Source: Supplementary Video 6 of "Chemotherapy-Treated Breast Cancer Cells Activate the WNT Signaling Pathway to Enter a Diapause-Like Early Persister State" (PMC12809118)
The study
The authors treat triple-negative breast cancer cells with chemotherapy (docetaxel, which stabilises microtubules, or carboplatin, which damages DNA) and study WNT signalling in the cells during treatment, using reporters, sequencing and live imaging.

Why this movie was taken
It is one of a set of live-imaging movies of untreated, docetaxel-treated and carboplatin-treated cells, used to follow individual cells over time. This one shows the human line MDA-MB-231-TGP with carboplatin; the dose is not given in the caption. The cells carry a stable TOP-GFP reporter: GFP (green) reports WNT/β-catenin-dependent transcription. The grey image is transmitted light and shows all cells. Single panel, field 1.75 x 1.29 mm, scale bar 400 µm. The printed clock runs from 0 to 2 days; the paper tracked cells every 2 h for 60 h. Many frames in the file are repeats.

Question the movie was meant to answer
What is the WNT reporter state of individual cells at the start of imaging under carboplatin, and does it change or stay the same over time?

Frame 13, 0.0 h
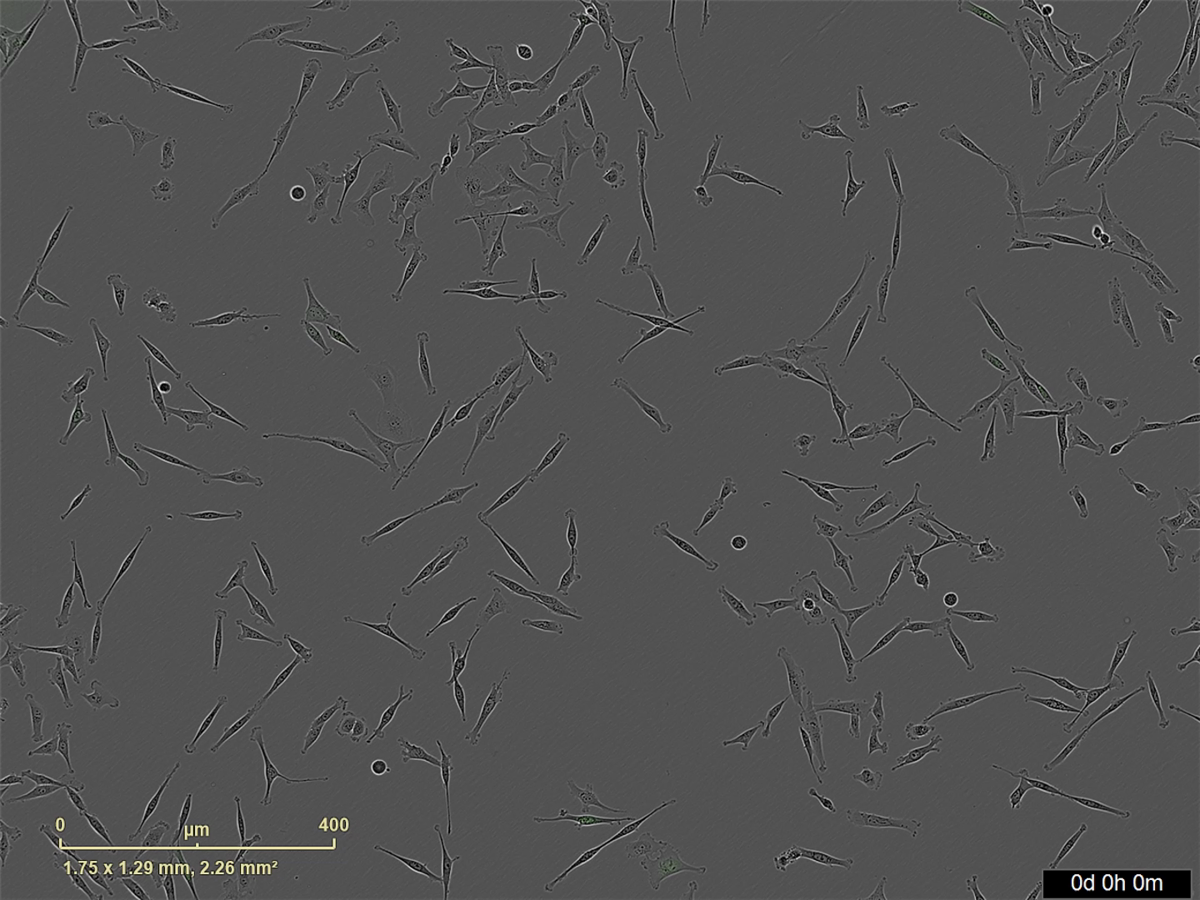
These are triple-negative breast cancer cells of the mesenchymal MDA-MB-231 line, spread singly or in loose clusters on the dish. Most are thin spindles with small ruffled tips, the shape of cells that crawl individually and make only weak contacts. When WNT signalling is off, a destruction complex (APC, AXIN, GSK3, CK1) marks β-catenin for degradation. WNT binding to Frizzled and LRP5/6 blocks that complex, so β-catenin accumulates, enters the nucleus and drives TCF/LEF targets, here including TOP-GFP. GFP must be made, mature and decay, so the reporter lags behind the pathway.

Carboplatin crosslinks DNA and stalls replication forks. This line is known to carry mutant p53, so damaged cells probably rely on S and G2 checkpoints, and the effects should build over hours to days.

At the start, the population looks largely healthy and subconfluent. Only a handful of scattered cells show GFP, some beside GFP-negative neighbours, so WNT output already differs between cells sharing the same medium. A touching pair of rounded cells looks like daughters finishing division; other isolated round cells could be mitotic, detached or dying. The question is whether the few WNT-high cells keep their state, and whether negative cells switch on.

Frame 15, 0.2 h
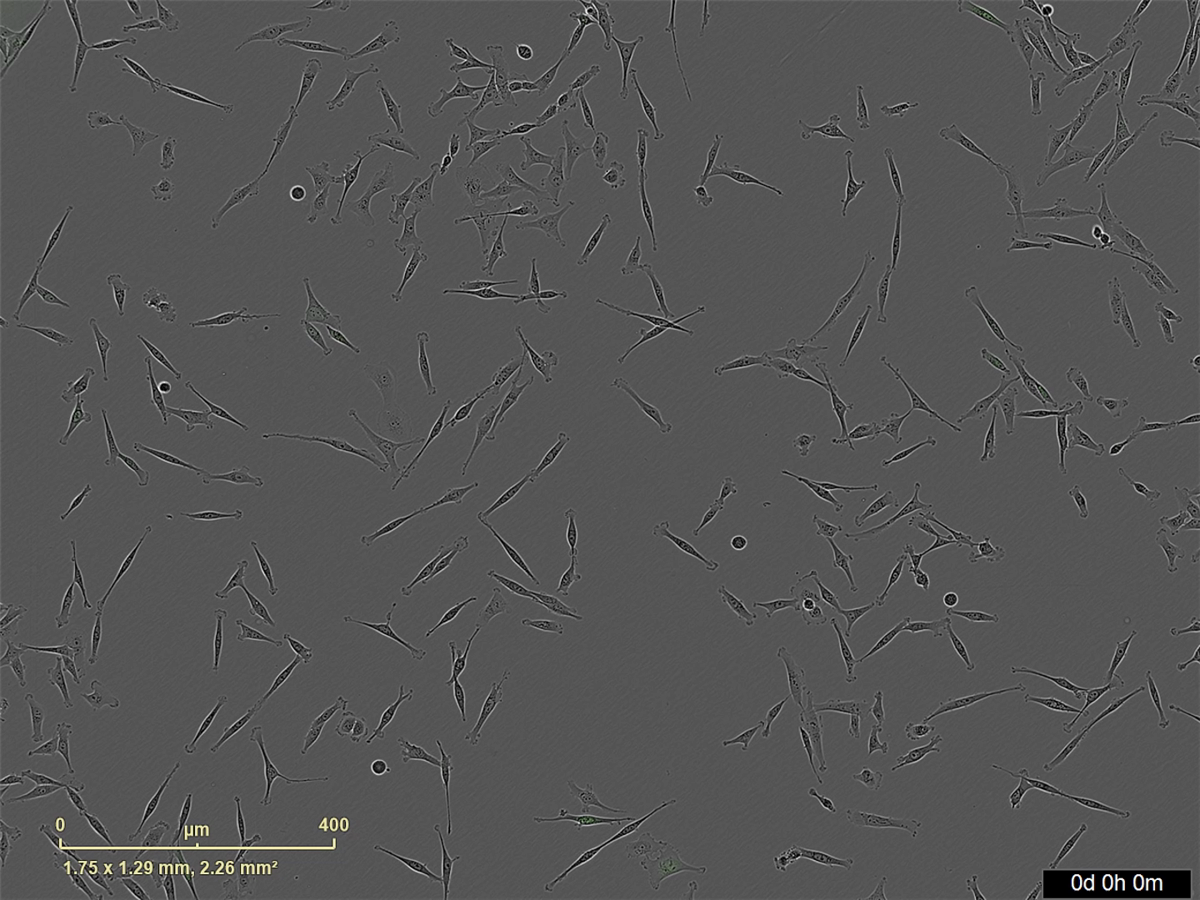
The cells have not visibly changed, and the printed clock still reads 0 h, so this is a repeat of the starting moment and no biological time has passed. Every spindle, ruffled tip and rounded cell is where it was, and the same few cells carry TOP-GFP. This says nothing yet about whether WNT output is stable or how the cells respond to carboplatin.

Seen closely, the touching pair noted earlier has a thin, ruffled margin around each cell body, which supports daughters re-spreading on the dish after division rather than dying cells. Neither shows obvious GFP. If they are new daughters, their mother probably entered mitosis before crosslinks could hold her in S or G2, though the time of drug addition is not given.

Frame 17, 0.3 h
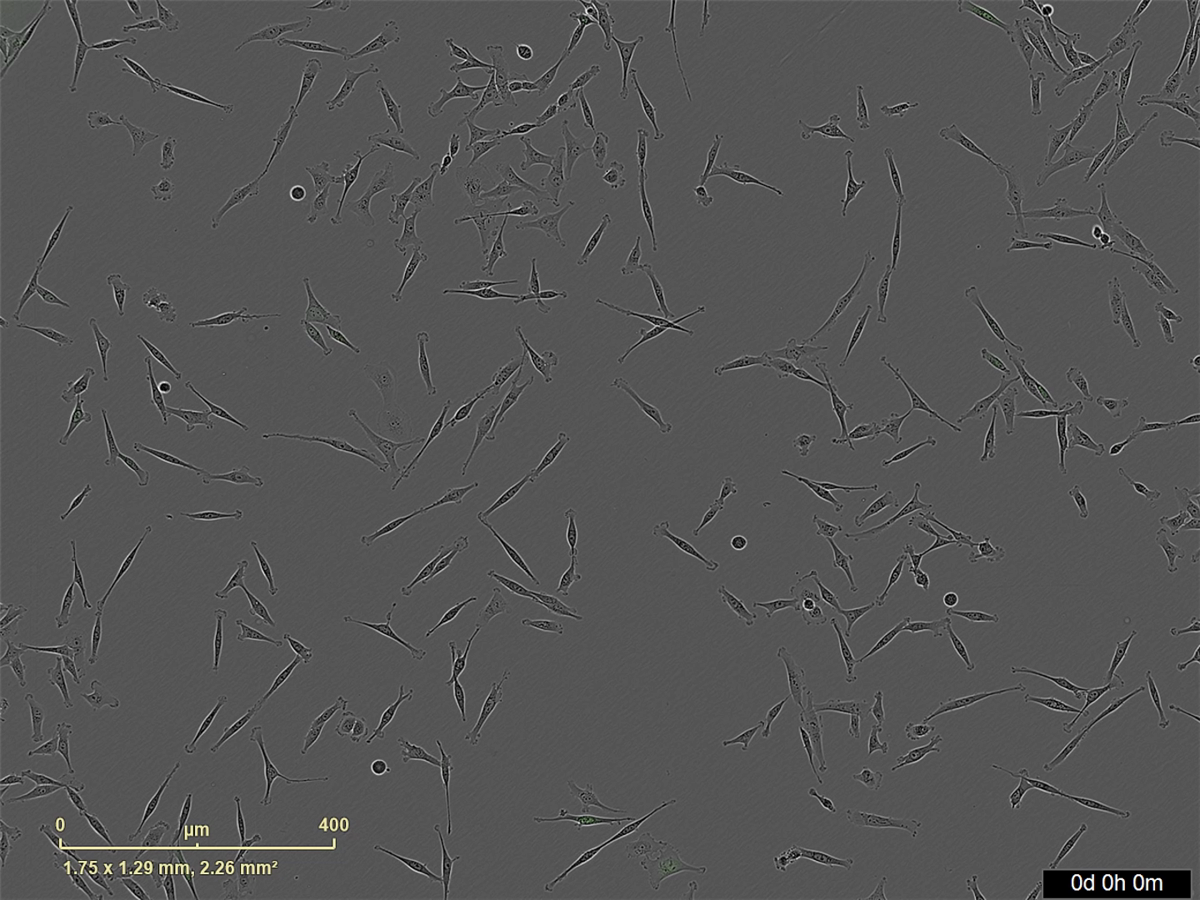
The cells have not changed: the clock still reads 0 h and every cell keeps its position, outline and TOP-GFP state, so this is the starting moment again. It cannot yet show whether WNT output is stable or how carboplatin acts.

The close view does add to the baseline. A few cells are already broad, thin and flat among the spindles, with a granular centre around a pale nucleus. In other work, DNA-damaged cells that stop dividing but keep growing often become large and flat, so such cells seen later cannot be put down to carboplatin unless they are followed from a spindle-shaped start. The GFP-positive spindle near the lower edge lies close to a flatter cell with no visible GFP. A WNT ligand in the shared medium would reach both, so the difference probably lies within the cells, in receptor levels, β-catenin turnover or reporter activity.

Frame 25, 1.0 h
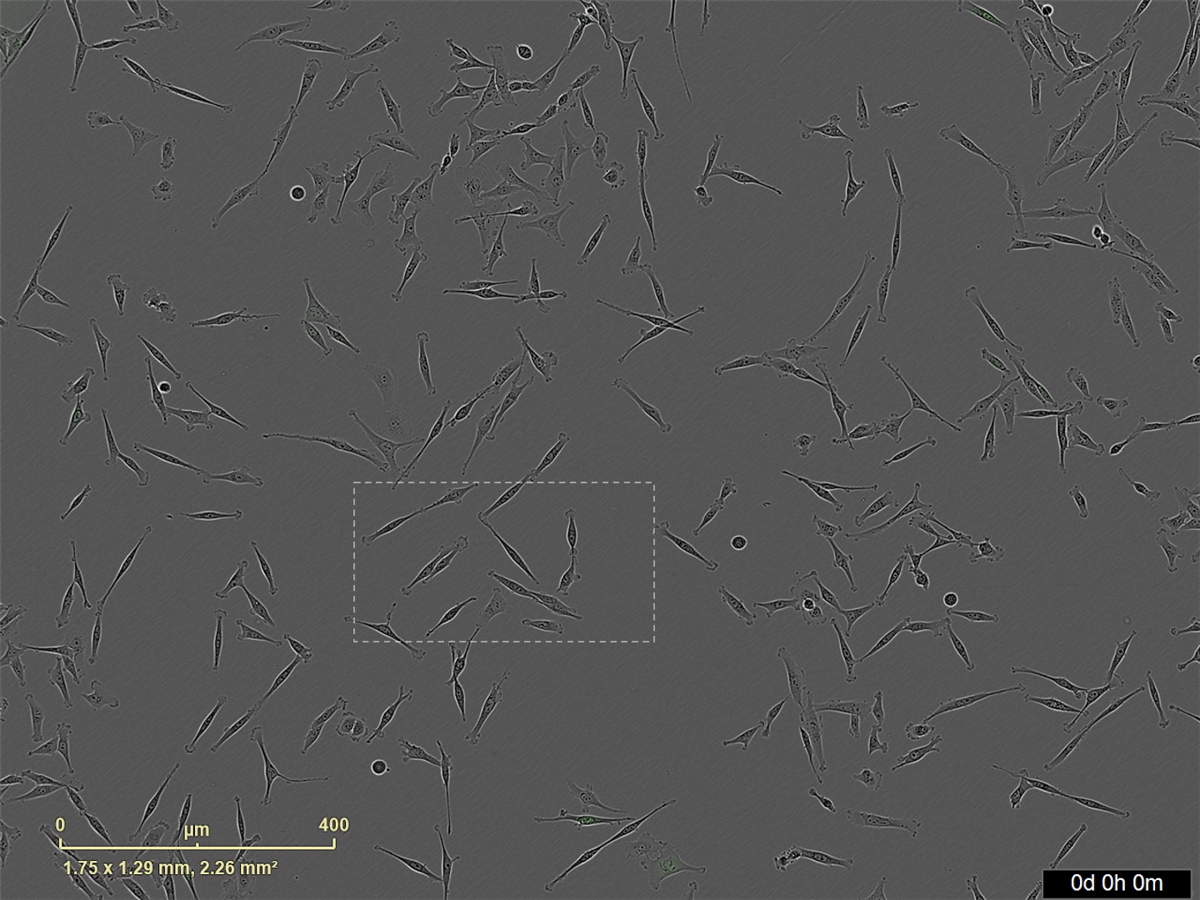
The cells have not changed: the clock still reads 0 h, and every spindle keeps its outline, contacts and TOP-GFP state, so carboplatin has had no further time to act in what we see.

The authors have now outlined a group of roughly a dozen cells, probably to follow them individually. Most are spindles, some lying side by side or tip to tip, with one flatter, broader cell among them, and none shows clear GFP. This makes them a useful WNT-low starting group: GFP appearing later in one of them would suggest that β-catenin/TCF transcription had switched on in that cell, rather than that an already positive cell had survived or divided. Lack of visible GFP does not prove the pathway is silent, since weak output could fall below detection or the reporter could be silenced. A GFP-positive spindle beside two neighbours, just outside the outlined group, shows the reporter can be detected nearby.

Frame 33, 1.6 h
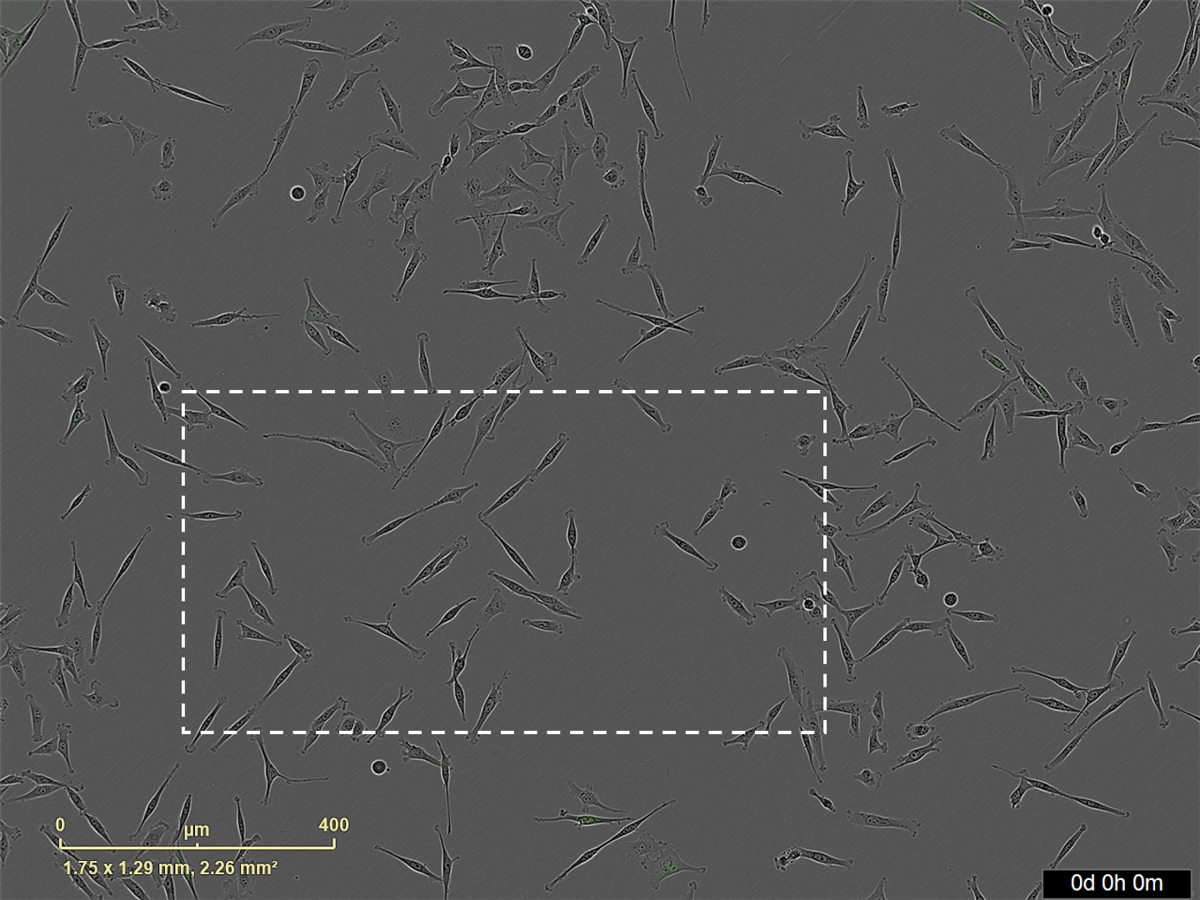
The cells are still at the starting moment: the clock reads 0 h and every spindle and rounded cell holds its place, so neither carboplatin nor WNT signalling has had further time to act. The outline has grown from about a dozen cells to a few dozen, so my earlier reading of it as a fixed WNT-low tracking group was premature.

The wider group is still mostly spindles without clear TOP-GFP, but it now takes in flat cells and a smooth, isolated sphere. That sphere could be a mitotic cell, rounded by cortical tension and internal pressure, or a detached or dying one; dividing and re-spreading would settle it.

Very faint GFP in a few cells outside the outline is clearer in some copies of this same moment than in others, which must be image processing. Dim cells therefore cannot be scored reliably as WNT-on or WNT-off; only sustained changes in brightness should count as switching.

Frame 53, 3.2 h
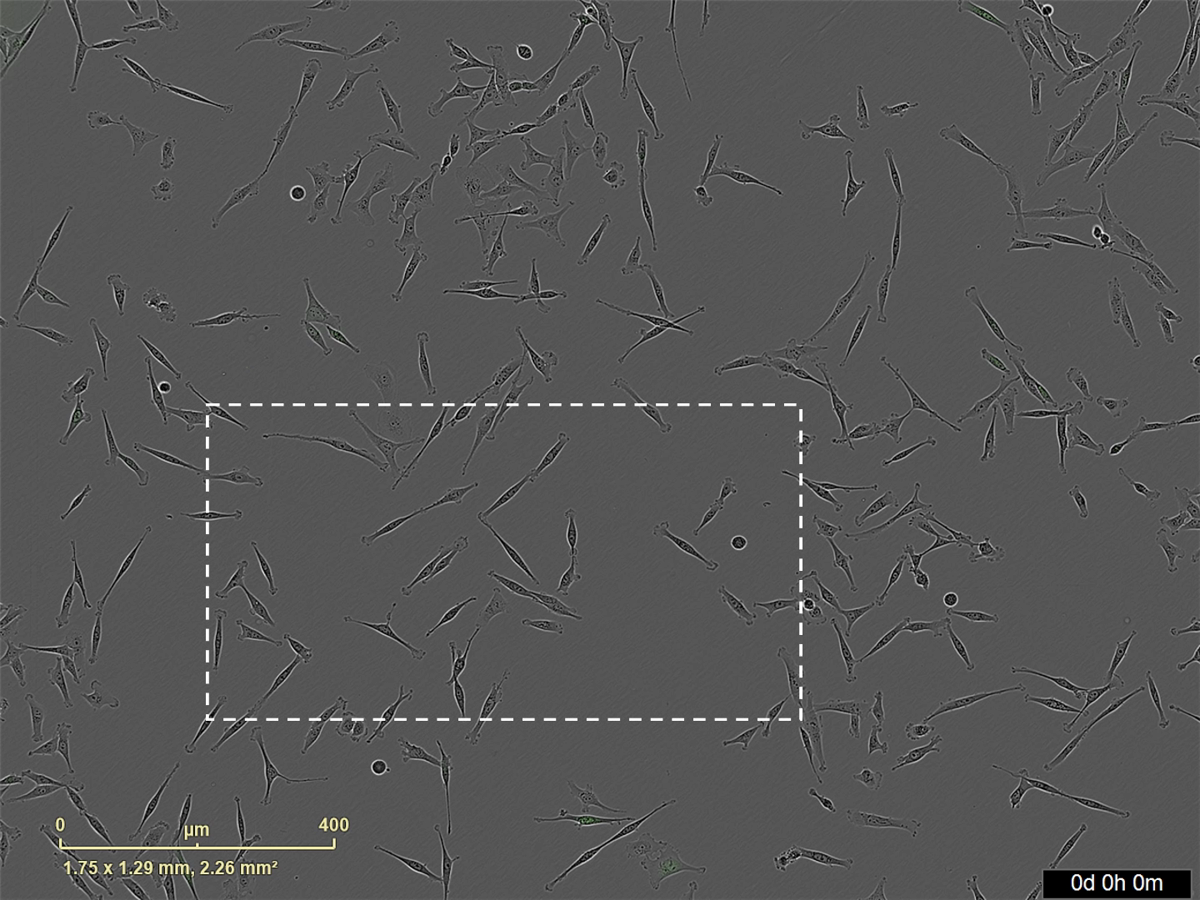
The cells have had no further time to act: the clock still reads 0 h, and every spindle, flat cell and rounded cell keeps its place and TOP-GFP state. Neither WNT output nor the response to carboplatin can be judged yet. The outline has now shrunk slightly around unchanged cells, so its boundary probably marks a region to be enlarged and does not define a set of cells chosen for their reporter state.

One baseline feature matters for later. A flat cell at the edge of the outlined group has a small, bright, compact body on or against it. This could be a dying neighbour's remnant, a loosely attached rounded cell, or material the flat cell is taking up; a still image cannot separate these. Since it is already there at the first time point, similar bodies seen later should not automatically be counted as deaths that occurred during imaging.

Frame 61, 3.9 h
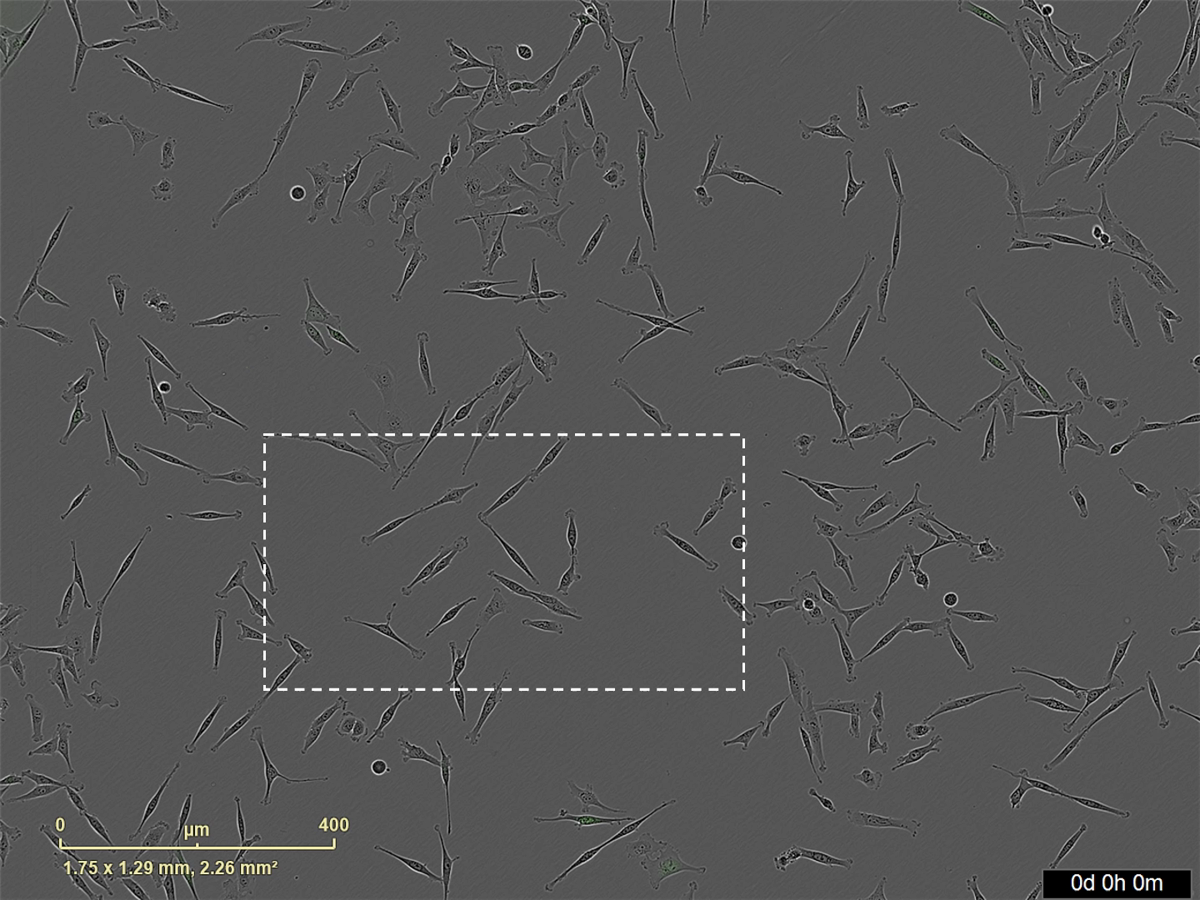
The cells are still at their starting moment: the clock reads 0 h, and every spindle, flat cell and rounded cell keeps its shape, contacts and TOP-GFP state. Neither carboplatin nor WNT signalling has had time to act, so reporter stability remains untested. Only the outline around the unchanged cells has kept shrinking.

Several spindles in the outlined area lie in close pairs, some flank to flank and others joined tip to tip, with no clear GFP in either partner. Some may be sisters from a division before imaging, although crawling cells also meet by chance. Sisters share the β-catenin and GFP present in their mother, so similar reporter levels in a true sister pair could reflect inheritance rather than a shared response to the drug. Watching a division during imaging would be needed to establish kinship and test whether WNT state passes to both daughters.

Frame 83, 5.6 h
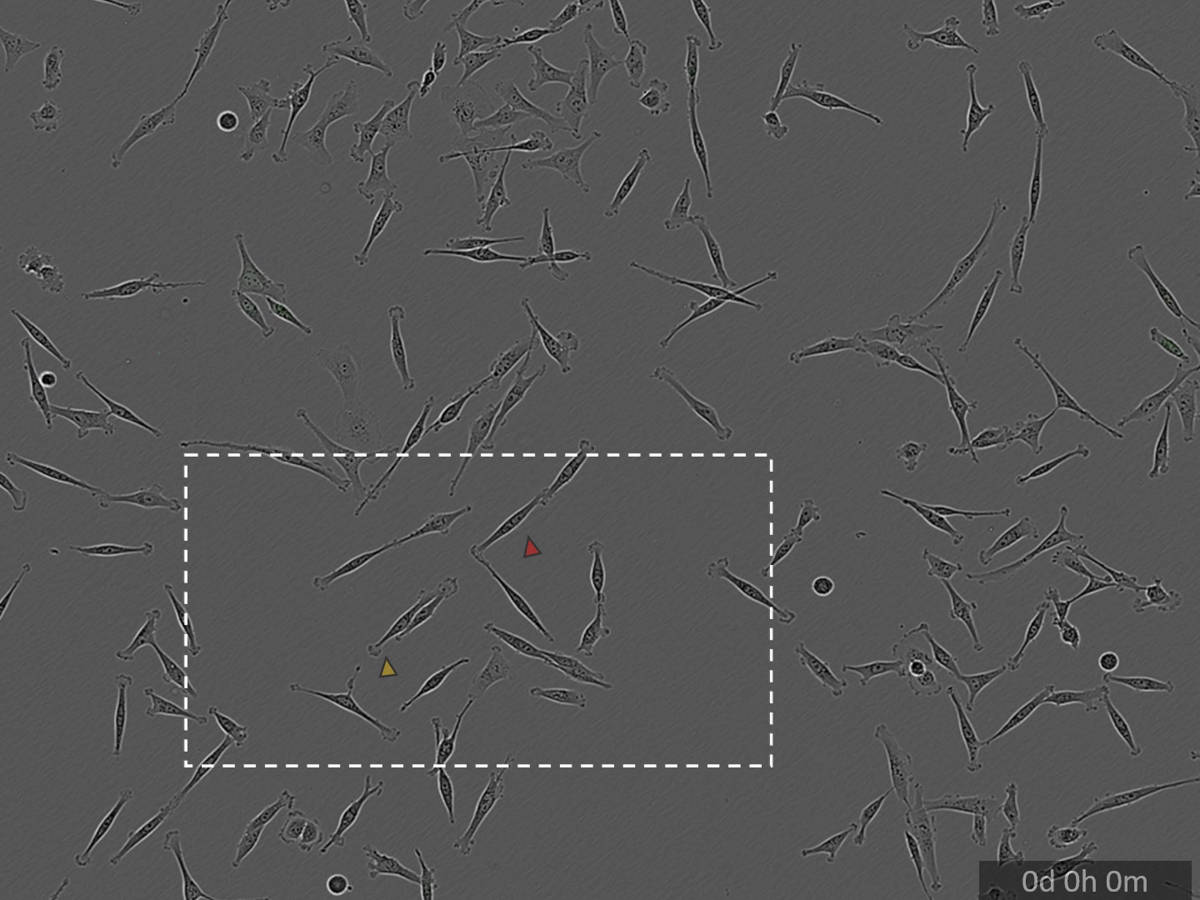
The cells are still at time zero: every spindle keeps its outline, contacts and TOP-GFP state while the view enlarges, so neither carboplatin nor WNT signalling has had further time to act. This supports the earlier reading that the outline marks a region for closer viewing.

Two arrowheads now pick out the cells to follow. One points to a spindle joined tip to tip with a neighbour, the other to a pair lying flank to flank. All are elongated and well attached, so they are in interphase and not visibly dying, and none shows clear GFP. They therefore begin WNT-low by this reporter, within its detection limit.

Their cell-cycle stage cannot be seen, yet it probably matters: a cell already past replication might divide once despite the drug, while one entering S phase would meet crosslinks at its forks. Different fates in the marked cells need not reflect different WNT states.

